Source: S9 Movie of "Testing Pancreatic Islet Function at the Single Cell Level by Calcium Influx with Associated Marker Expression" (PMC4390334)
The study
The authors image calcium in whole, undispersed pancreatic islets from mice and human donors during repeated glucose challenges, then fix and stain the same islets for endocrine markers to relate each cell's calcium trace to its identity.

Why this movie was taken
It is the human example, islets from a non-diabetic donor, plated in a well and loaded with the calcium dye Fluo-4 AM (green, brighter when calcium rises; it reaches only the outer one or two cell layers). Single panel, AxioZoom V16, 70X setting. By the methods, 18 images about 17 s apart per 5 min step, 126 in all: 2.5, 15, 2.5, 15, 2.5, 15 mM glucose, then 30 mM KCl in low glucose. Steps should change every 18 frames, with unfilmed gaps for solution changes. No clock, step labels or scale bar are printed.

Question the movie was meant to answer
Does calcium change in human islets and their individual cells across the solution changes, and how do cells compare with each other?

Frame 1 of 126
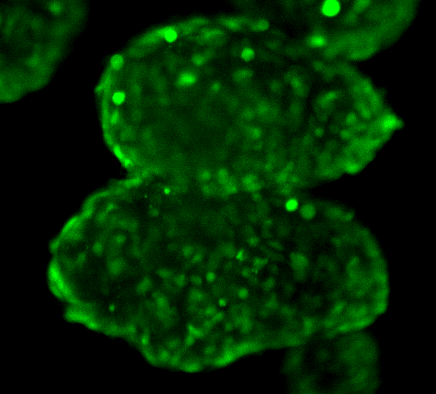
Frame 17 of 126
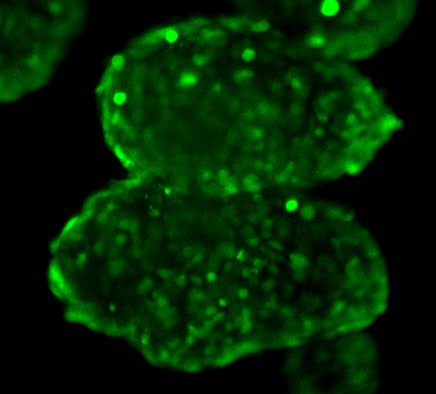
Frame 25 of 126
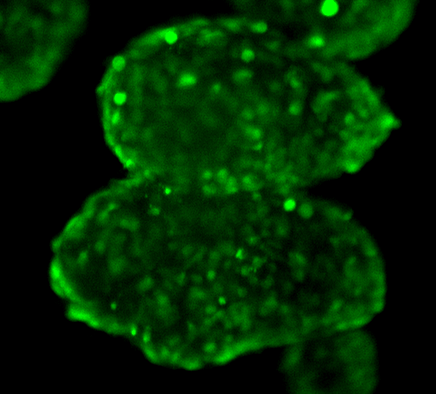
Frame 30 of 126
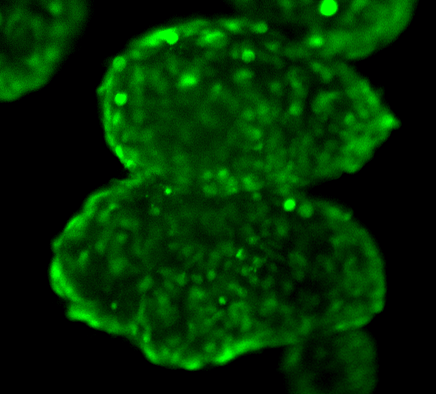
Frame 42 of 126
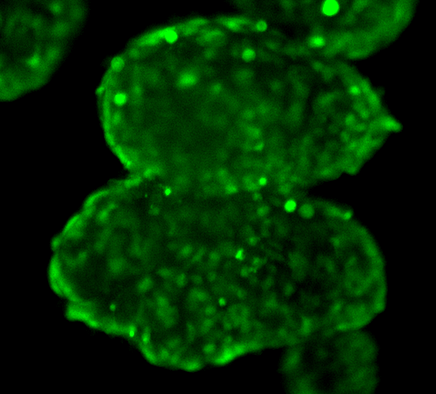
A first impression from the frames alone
Reused recordings stand in for separate steps, and a landmark suggests the true order. Frames show: frames 19-36 and 55-72 are the same images, frames 1-10 match 81-90, and 11-18 repeat 3-10. The edge spot is bright in 37-54 and 55-62, fades over 63-66, and is absent from 73 onward. It is also absent in 1-18 but bright again in 22-25. Inference: the spot changes only once if the order is 37-54, 55-72, 73-90, 91-108. On that order the displayed opening baseline and first 15 mM step are substitutes, and the real ones are not shown. The 73-90 decline probably does follow the 55-72 challenge, which ties one recovery to its own stimulus. The movie then supports two glucose challenges, not three.

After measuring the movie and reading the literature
Human islet movie shows one challenge twice
In this movie of human islets given sugar three times, the first and second sugar responses are the same 18 images and the opening baseline shares its images with a later rest period, so only two separate sugar responses are actually shown.

The movie should show human islets answering three rises in glucose. It contains two independent ones.

Two limits come first. Raw files and timestamps cannot be examined, so cause and intent are unknown. And the true position of the copied block is an inference with one measurement against it.

What is seen: all 18 images of the first 15 mM step (19-36) are those of the second (55-72). The opening low-glucose step is frames 81-90 with eight frames replayed. After removing the islet's structure, frame noise correlates 0.93-0.97 across all 18 challenge pairs, and at most 0.31 among unrelated frames. For 1-10 and 81-90 it reaches 0.97-1.00 in 8 of 10 pairs after registration; the two ends are lower because their neighbours differ. Living cells do not repeat camera noise.

Which copy is original? The landmark stays bright through 37-62, fades by 66 and stays dim to 108, whereas the displayed order needs abrupt switches. Of 239 spots, 144 jump less from 72 to 73 than from 36 to 37; 95 do not. High-pass image correlation favours the other order (0.84 vs 0.72). I give 80% to 55-72 being original, with 73-90 its own recovery.

It recurs in two of three other movies, both from one wild-type mouse islet: step 1 returns as step 3, in 17 of 18 noise pairs each. The db/db movie is clean.

Some plots probably carry it. Fig 5A is the movie's lower islet. A scale fitted to steps 3-7 predicts the start of Fig 5B within 0.015 by eye, and Fig 5B and the Fig 5F mean show a bump near 190 s, where the loop restarts. In S2 Fig A the alpha-cell trace repeats between step 1 and step 3 (r 0.99 by eye, step 5 control -0.14), though I could not find that pattern in the S6 pixels. Fig 5C differs over its first 600 s, so an original first challenge may exist.

Consequences: glucose responsiveness stands, because 55-72 and 91-108 are different recordings and KCl is separate. What weakens is the repeat count for this one islet and its baseline, which comes from a recovery. The other two human islets behind the 51% figure were not visible and cannot be judged.

The passages read disclose no reuse and one index search found no correction. Timestamped raw files would settle order and cause.

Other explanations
1. Truly reproducible responses. Against: frame-specific noise matches in 18 of 18 pairs. Under 1%.
2. Encoding or decoding fault. Against: repeats are whole 18-frame steps with their own subpixel shifts, and S8 in the same format is clean. Under 2%.
3. The copied challenge truly belongs at step 2, and step 4 is the stand-in. For: high-pass correlation at 36/37 and 95 of 239 spots. Against: landmark, mean spot jump, brightness. About 20%.
4. Only the movie file is affected, and the plots used other images. For: Fig 5C differs over its first 600 s, and the S2A spike pattern could not be located in S6 above chance. Against: loop bump in Fig 5B and 5F; S2A step 1 and step 3 match at r 0.99 by eye. About 20%.

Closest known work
Nearest opened: PMC4390334, the source (opened in passages, all figures): same movie, presented as three separately imaged challenges. What is left as new is the identification of the copied steps here and in S6/S7. A title search returned no correction; the index does not cover PubPeer or the journal site.
PMC12505991 (opened): journal screening for duplicated images in papers; same kind of problem, not this movie.
PMC13558592 (opened): detection of duplicated frames in general video; same signature, not microscopy.
PMC4941872 (search abstract only): survey of duplicated images in papers; known kind of problem.
PMC5159830, PMC4878268 (search only): single-cell islet imaging; no bearing on reuse.

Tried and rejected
Chance similarity: rejected with other pairs and off-by-one controls. File-format fault: rejected with S8. The taller first peak of Fig 5B as proof of a separate challenge: rejected, as the peak falls on step 3's opening frames and is predicted by the movie (1.107 predicted, 1.111 read). Whole-image continuity for ordering the blocks: came out against my order. Search for S2A's spike pattern in S6 pixels: failed, best r 0.72 against a shifted-control maximum of 0.67 in step 1, and below control in steps 3 and 5, so S2A was not tied to a pixel. Single-spot traces with jumps at every boundary, such as 103,124, were treated as possible shift or focus effects.

